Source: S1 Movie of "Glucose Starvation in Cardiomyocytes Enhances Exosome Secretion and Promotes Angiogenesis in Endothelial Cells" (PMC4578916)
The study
The authors culture cardiac muscle cells with glucose (-St) or without it (+St, starvation), examine the exosomes (small secreted vesicles) they release, and test whether these affect endothelial cells.

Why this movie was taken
It is the glucose-replete (-St) condition of a live co-culture experiment. H9C2 rat cardiac cells carry CD63-GFP (green), a tag for the exosome marker CD63. Primary endothelial cells from the aorta of newborn β-actin DsRed mice express DsRed throughout (red). The two types were mixed 1:1 the day before imaging. Single panel: green and red over what looks like a grey transmitted-light image. Confocal microscope, 63x oil objective, 37°C; the methods give an interval of "1 min and 30 second" for 1 h. No clock or scale bar is visible in the frames seen. The first and last frames differ in framing and apparent magnification; the paper does not explain this.

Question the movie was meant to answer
With glucose present, where is the CD63-GFP signal over time relative to the two cell types, and does its distribution change?

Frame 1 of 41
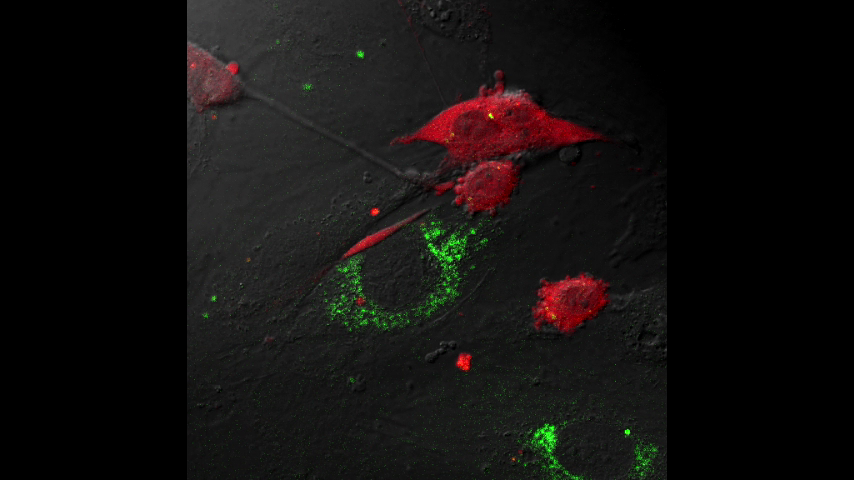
The heart-derived H9C2 cells are holding most of their CD63 in a store of vesicles around the nucleus. CD63 is a membrane protein of late endosomes, lysosomes and multivesicular bodies; when multivesicular bodies fuse with the plasma membrane, their internal vesicles leave as exosomes, which a neighbour can bind or engulf. The movie asks whether, with glucose present, CD63-GFP stays in this store or moves toward the DsRed endothelial cells.

The central H9C2 cell is broad and flat, with CD63-GFP puncta curving around an unlabelled nucleus; a second cell has a similar arc. Individual exosomes lie below the resolution limit, so the larger puncta are probably endosomal compartments or clusters.

One endothelial cell is well spread, while two are rounded and covered in blebs, from stress, poor adhesion or active cortical contraction. A slender DsRed-positive process or cell lies along the central H9C2 cell, so the two types are close enough for short-range exchange.

A few CD63-GFP spots already coincide with endothelial cells, notably one near the spread cell's nucleus. After a day together this could be earlier uptake, but vesicles on the surface or autofluorescence would look similar. DsRed fragments, one overlying the central H9C2 cell, suggest that endothelial cells shed material too.

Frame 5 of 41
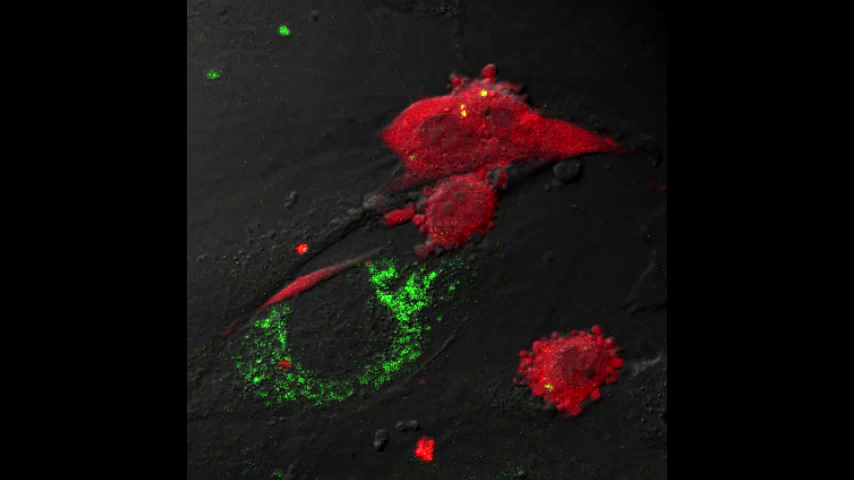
The spread endothelial cell is pulling in one end while the H9C2 cell keeps its CD63 store in place. Once the steady increase in magnification is allowed for, the endothelial cell's tapered tip on the side facing away from its long tail has withdrawn into a blunt edge, probably through loss of adhesion and actomyosin contraction. Blebs along its upper edge, and on both rounded cells, keep changing shape, so the rounded cells are still mechanically active. One of them extends a bleb-like protrusion toward the nearby CD63-rich region.

Inside the spread cell's outline, the CD63-GFP/DsRed spots rearrange: one prominent spot gives way to a shifting cluster, then to separated spots. Such movement fits endosomes carried along the cytoskeleton, but vesicles moving in and out of focus could also change their number, and autofluorescent lysosomes move too. The H9C2 arc keeps its shape, and no CD63 punctum can be followed from it into an endothelial cell.

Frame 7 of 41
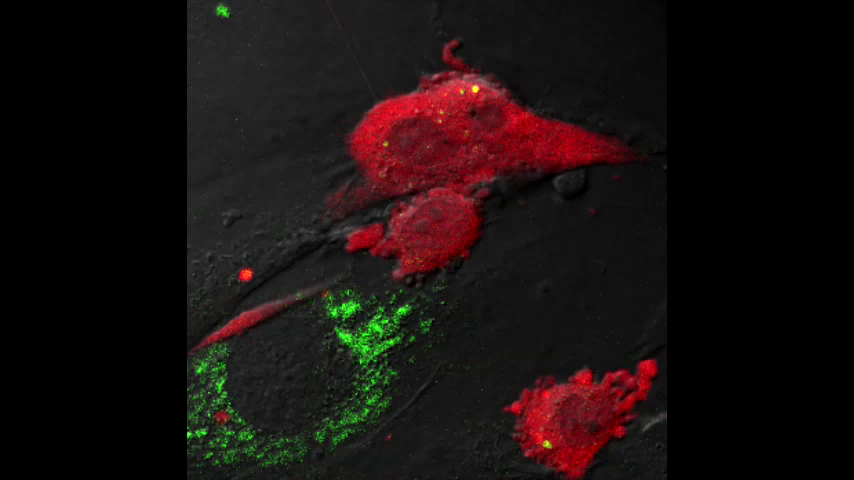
The isolated rounded endothelial cell suddenly throws out a chain of large DsRed-filled blebs on the side facing away from the central H9C2 cell. One frame earlier its fringe was still fairly even, so the chain formed within about 1.5 min. Local weakening of the actin cortex under high myosin tension would probably let cytoplasm push out this fast. One such burst does not show that the cell has polarised, and its nucleus still looks intact, so the blebbing alone does not establish apoptosis. The spread cell has also replaced the short blebs on its upper edge with a curled protrusion, and a faint, thin DsRed-positive flap near the rounded neighbour has become more extensive.

In the spread cell, one CD63-GFP/DsRed spot near the upper edge stays bright while the others become smaller and more scattered. The isolated cell's elongated spot becomes compact, as a rotating or clustering endosome might. H9C2 cells keep their CD63 arc, so these changes need no new transfer.

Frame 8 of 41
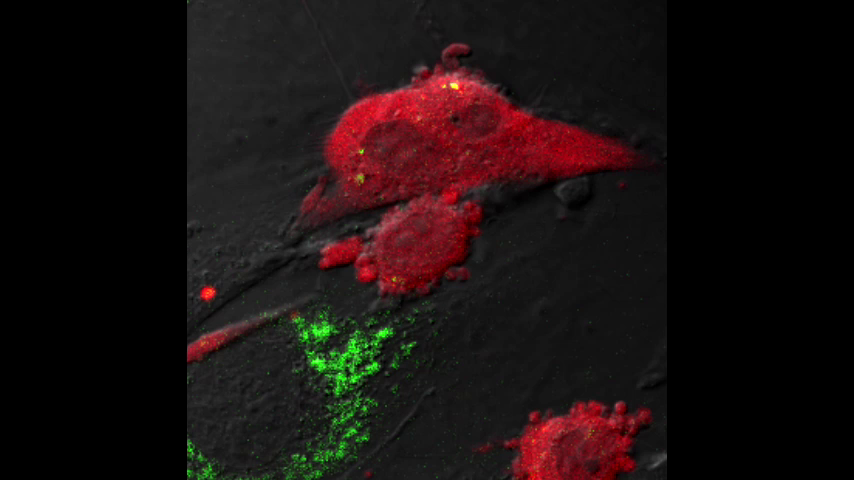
The isolated rounded endothelial cell has pulled most of its long bleb chain back within a single frame, leaving small round blebs, while a faint, thin string of blebs appears on the opposite side, facing the H9C2 cell. Blebs retract once an actin cortex reassembles beneath the membrane, as shown in cancer cells (PMC7817837), which probably explains the reversal here. Its neighbour also swaps irregular projections for rounded blebs but keeps the large protrusion near the H9C2 cell.

In the spread cell, two CD63-GFP/DsRed spots beside the larger nucleus become brighter while fainter central spots fade, and the upper spot becomes an elongated pair. Endosomes may be clustering, but both DsRed-poor nuclear areas also look sharper, so a focus shift could contribute. Those two areas suggest a binucleate cell or two overlapping cells.

The H9C2 store keeps its clumps and arc, with no visible stream toward the endothelial cells. The isolated cell's CD63 spot probably lies outside the field, so its absence is not evidence of loss.

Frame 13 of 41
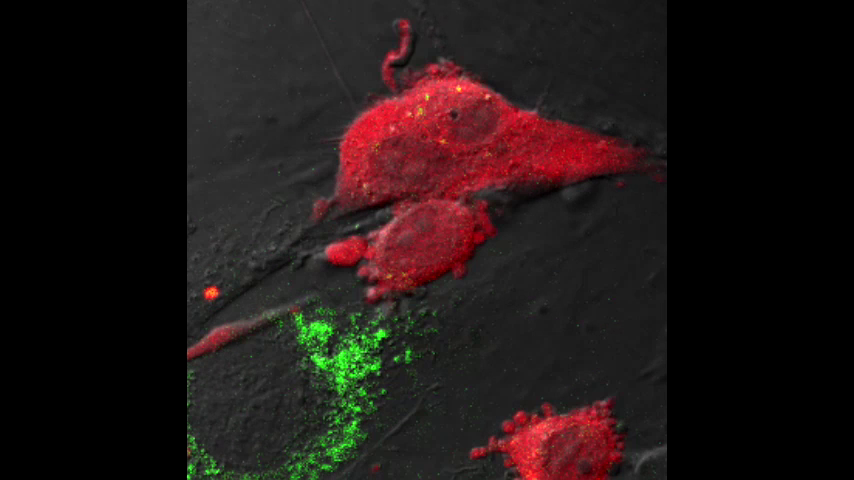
The spread endothelial cell keeps detaching at its blunt end. Its thin flap beside the rounded neighbour withdraws to a small DsRed-positive knob, and the edge pulls in, leaving fine strands that are probably retraction fibres still stuck to the substrate. On its upper edge the curled protrusion shrinks away, irregular blebs replace it, and within the last frames a longer, twisted DsRed-filled process shoots out, as fast as local cortical weakening under pressure would allow.

Inside this cell, the pair of CD63-GFP spots beside the larger nucleus lasts most of the interval, then fades while spots between the nuclei brighten and the upper cluster breaks up. Endosomes may be dispersing, but the larger nucleus blurs as the smaller sharpens, so a focal shift could explain much of this.

The isolated cell's faint string toward the H9C2 cell fills into a chain of blebs within a frame or two, then shortens, while large blebs still come and go on its other side. This argues against stable polarity. The H9C2 store holds its arc, with no traceable transfer.

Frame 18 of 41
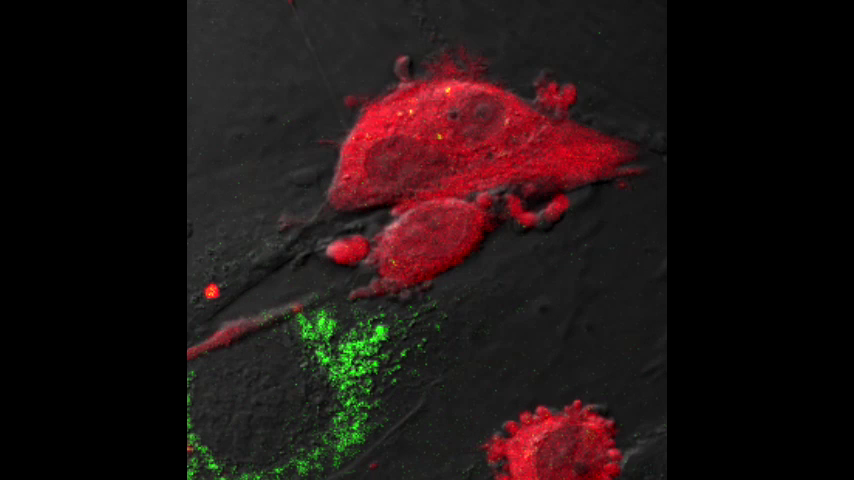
The endothelial cells keep pushing out and withdrawing DsRed-filled protrusions while their main bodies hold. The twisted process on the spread cell shortens and is largely gone within two or three frames, faster than a stable migratory extension would normally turn over. A lobed protrusion then grows nearer the tail. Between the spread cell and its rounded neighbour, a worm-like process appears from one frame to the next, then curls and looks beaded; its parent cell is unclear. Pressure-driven cytoplasmic flow through weak cortex, followed by actomyosin recovery, would explain this. The isolated cell again loses its bleb chain and regains an even fringe.

In the spread cell, the upper and central CD63-GFP spots persist through most of the interval, supporting discrete compartments over random noise. Another beside the larger nucleus brightens, then disappears abruptly, perhaps by moving out of focus. H9C2 cells retain their arc, with scattered outer puncta but no traceable transfer.

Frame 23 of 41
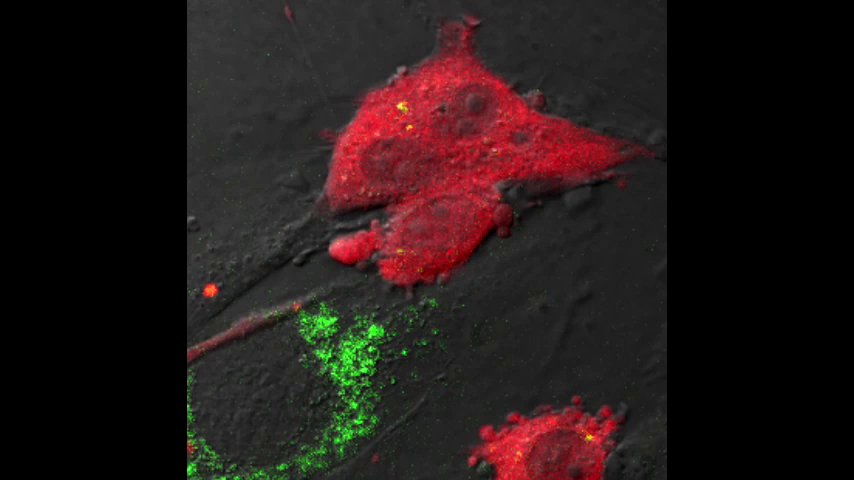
The spread endothelial cell is building a sturdier protrusion while its neighbour withdraws two. On its upper edge a ragged fringe gives way to a thin spike, then over several frames to a broad-based, DsRed-filled column with a curled tip. The adjoining cell body rises into a peak, so cytoplasm is advancing with it. This slower growth suggests actin-supported extension, though pressure may contribute.

Tailward of the smaller nucleus, a round DsRed-poor area appears and widens. It is probably a vacuole that excludes cytosol, though local thinning could look similar; it has no clear CD63-GFP rim.

The worm-like process shortens to a few blebs on the rounded neighbour, its likely parent. The same cell loses its extension toward the H9C2 cell.

In the spread cell, separate CD63-GFP/DsRed spots give way to a brighter cluster on the blunt-end side of the smaller nucleus, consistent with endosomes converging. A spot beside the isolated cell's nucleus persists for several frames, perhaps having moved into focus. The H9C2 arc keeps its shape, with no punctum traceable across to either cell, so the new spot is not proof of fresh uptake.

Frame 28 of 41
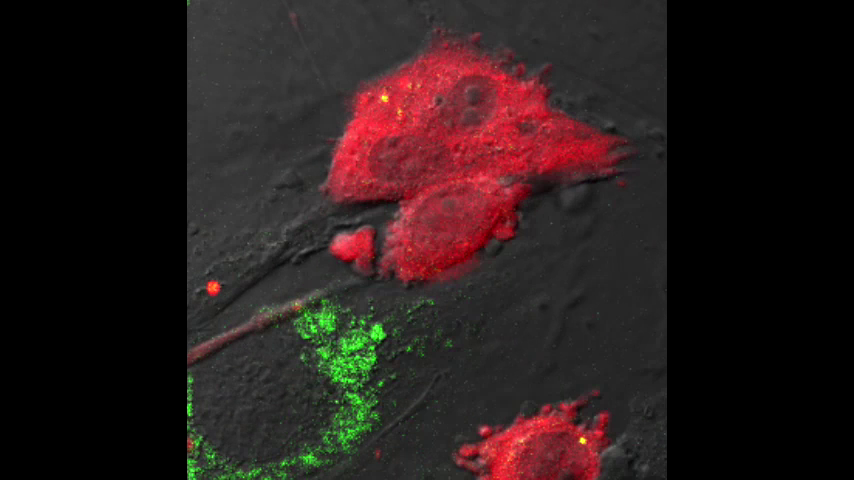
The spread endothelial cell loses the column it had built: it narrows to a thin spike, then collapses within about two frames into a broad peak with a ragged fringe. The sturdier, actin-supported extension I proposed was therefore short-lived, though the peak shows that some cytoplasm stays forward. Its tail tip frays into fine strands, probably as adhesions give way and leave retraction fibres.

The DsRed-filled lobe between the rounded neighbour and the H9C2 cell turns from oval to angular, and a clear gap opens beside the neighbour. It may have been pinched off, or may remain joined outside the focal plane. The isolated cell again lengthens its blebs into chains.

In the spread cell, the CD63-GFP/DsRed cluster splits, regroups and dims, then a compact bright spot appears nearer the upper edge, as if endosomes were moving outward or into focus. The isolated cell's spot persists beside its nucleus and becomes compact, favouring a discrete compartment over noise. The H9C2 cell keeps its CD63 arc, with no traceable transfer.

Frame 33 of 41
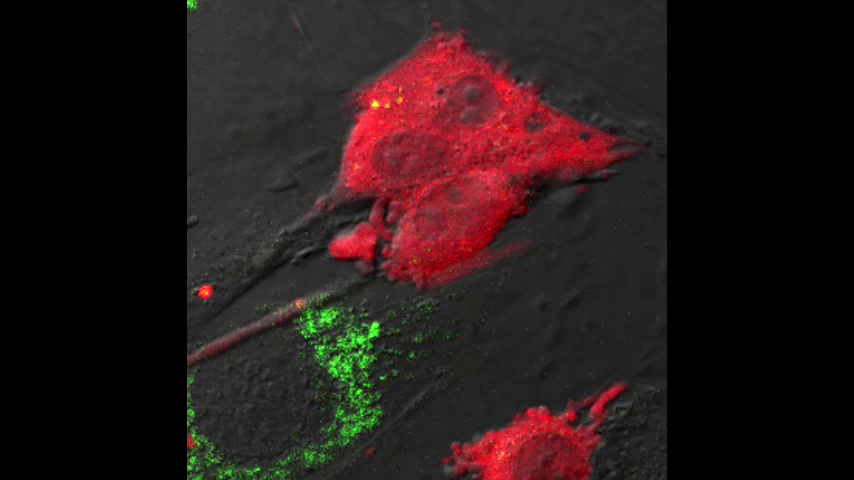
The spread endothelial cell is remodelling both corners of its blunt end. The corner nearest the H9C2 cell pulls in, leaving a faint DsRed-positive strand, probably a membrane tether still held by adhesions. The opposite corner pushes out a DsRed-filled flap for a few frames, then largely withdraws it. Its upper peak persists, while a thin spike there lasts about one frame. In the tail, the vacuole-like DsRed-poor area keeps enlarging and a second, smaller one appears nearer the tip; stable round outlines favour vacuoles over thinning.

The rounded neighbour first forms blebs on its side facing the DsRed lobe; by the last frame these give way to curved, worm-like processes in the gap. Beneath it, a thin flap spreads, suggesting local respreading. The isolated cell's bleb chain lengthens into a finger pointing away from the H9C2 cell.

In the spread cell, CD63-GFP spots separate and regroup near the upper edge while both nuclei stay sharp, as moving endosomes would. The isolated cell's bright spot fades and is gone by the end. The H9C2 signal dims slightly at the same time, so a small focus or illumination change may contribute. The H9C2 store keeps its arc, with no traceable transfer.

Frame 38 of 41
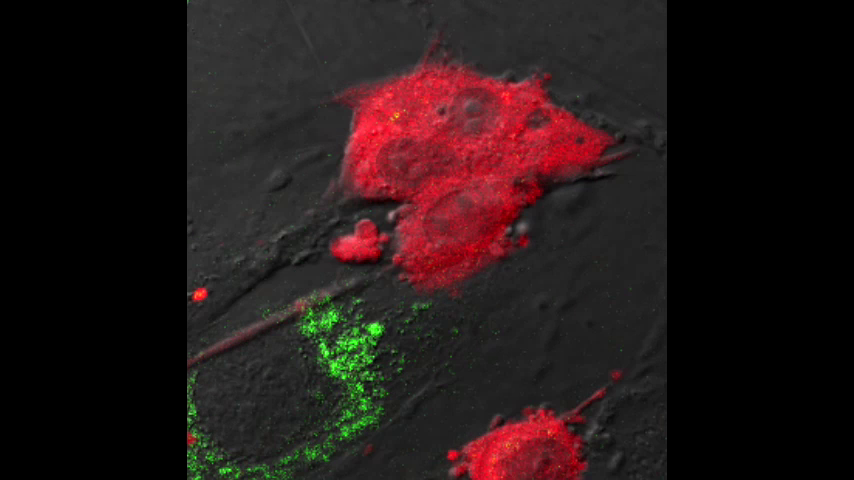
The spread endothelial cell is drawing down its upper peak while a different corner sharpens. The peak sinks into a low, broad edge, leaving one thin spike. At the blunt end's upper corner, a ragged flap returns, shrinks, and is replaced over the last two frames by a pointed DsRed-positive extension. The cell is probably redistributing contraction and adhesion rather than committing to a direction, though it keeps retrying the same corner.

The rounded neighbour's curved process spans the gap to the DsRed lobe, then withdraws to a stub within about a frame. The lobe stays behind with no visible link, favouring a detached fragment, though an out-of-plane connection remains possible. The flap beneath this cell is no longer distinct, while its lower edge looks broader. The isolated cell's finger thins to a thread with a beaded tip, as a tether might once cytoplasm drains back.

In the spread cell, CD63-GFP spots shift from the upper edge toward the space between the nuclei and dim, consistent with inward endosome transport, though small depth changes could contribute to the dimming. The H9C2 arc persists, with no traceable transfer.

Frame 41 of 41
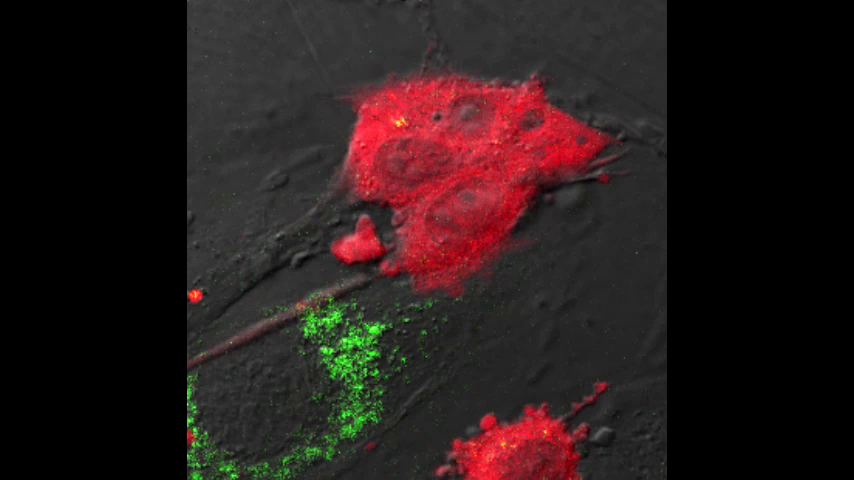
The rounded neighbour is flattening back down. Blebs on its side away from the DsRed lobe pull in, while thin, ragged flaps spread from its lower edge and a blunt knob grows toward the slender DsRed-positive process. Actin-driven spreading and new adhesion are probably replacing pressure-driven blebbing there, which supports the respreading I suggested earlier. The slender process fills with DsRed farther past the H9C2 store, so its tip and the knob are now nearly touching, perhaps the start of a contact between the two. The spread cell's pointed corner recedes to a faint strand. The isolated cell's thread becomes beaded along its length, as a tether under membrane tension can, while its blebs enlarge.

In the spread cell, separate CD63-GFP spots gather into one compact cluster that persists, so their earlier dimming was partly reversible; endosomes could be clustering or returning to focus. Spots are also visible in the isolated cell, making bleaching a poor explanation for the earlier loss.

The H9C2 store ends the hour still in its perinuclear arc. With glucose present, this field shows no traceable transfer, though single exosomes could have crossed undetected and the endothelial spots' origin remains unresolved.

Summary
CD63-positive endosomes and multivesicular bodies can release exosomes by fusing with the plasma membrane (PMC5839777), and a neighbouring cell can bind or engulf these vesicles. Times assume 1.5 min per frame. At 0 min the H9C2 cells hold most CD63-GFP in perinuclear arcs, and a few CD63-GFP spots already coincide with DsRed endothelial cells. The central arc keeps its overall form through 60 min.

The endothelial cells change much more, with brief protrusions suggesting shifting cortical tension and adhesion. The spread cell's tapered tip is blunt by 6 min and its flap is withdrawn by about 18 min. It blebs throughout, and builds a column by 33 min that collapses by about 36 min. Its rounded neighbour spreads thin flaps from about 42 min, probably by renewed adhesion and actin-driven spreading. The isolated cell keeps blebbing. CD63-GFP spots inside the spread cell scatter, regroup and end as one cluster, as endosomes might, although focus changes contribute.

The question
The movie answers this partly. With glucose, CD63-GFP stays mainly in the H9C2 perinuclear store (frames 1, 8, 18, 33 and 41). A small fraction coincides with endothelial cells from frame 1. Its spots move within the spread cell without a sustained increase: their summed signal fluctuates and is about half as high in frames 36–41 as in frames 8–16. I saw no punctum cross from one cell type to the other.

Low-level transfer remains possible because single exosomes are below the resolution limit and the view is one optical plane. Earlier uptake, surface vesicles and autofluorescence are not separated. The view magnifies about 1.9-fold over frames 1–8, leaving only one H9C2 store followable. This movie alone cannot show an effect of glucose; in the paired starvation movie (S2), bright CD63-GFP spots are also present in endothelial cells from the start, so it does not capture their arrival either.

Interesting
1. The slender endothelial process draws back its DsRed-filled tip by frame 5, then refills past the H9C2 store from about frame 27 and nearly meets the rounded neighbour by frame 41. A spot with DsRed and CD63-GFP signal lies beside the process in frames 1–4 and on it later, so it may belong to the H9C2 cell or be debris rather than mark an exchange site. Confidence is high in the extension, low in exchange. Z-stacks, correlative electron microscopy and a pH-sensitive CD63 reporter would test this.

2. A round, DsRed-poor area appears in the spread cell's tail at about frame 20 and enlarges roughly tenfold in area by frames 36–41; a smaller one joins it by about frame 30. Their lasting round outlines suggest vacuoles or swollen endosomes. A macropinosome is possible, but persistent growth without a clear CD63-GFP rim does not show exosome uptake. Confidence in growth is high, in identity low. Fluorescent dextran, with and without a macropinocytosis inhibitor, would distinguish these.

3. A DsRed-filled lobe stays between the rounded neighbour and the H9C2 cell after a connecting process withdraws (frames 33–39), and it keeps changing shape. It may be a shed, still-active fragment, so material could also travel from endothelium to H9C2, or it may stay joined out of plane. Confidence in detachment is moderate to low. Photobleaching the lobe, a membrane dye and z-stacks would test continuity; longer imaging would test uptake.

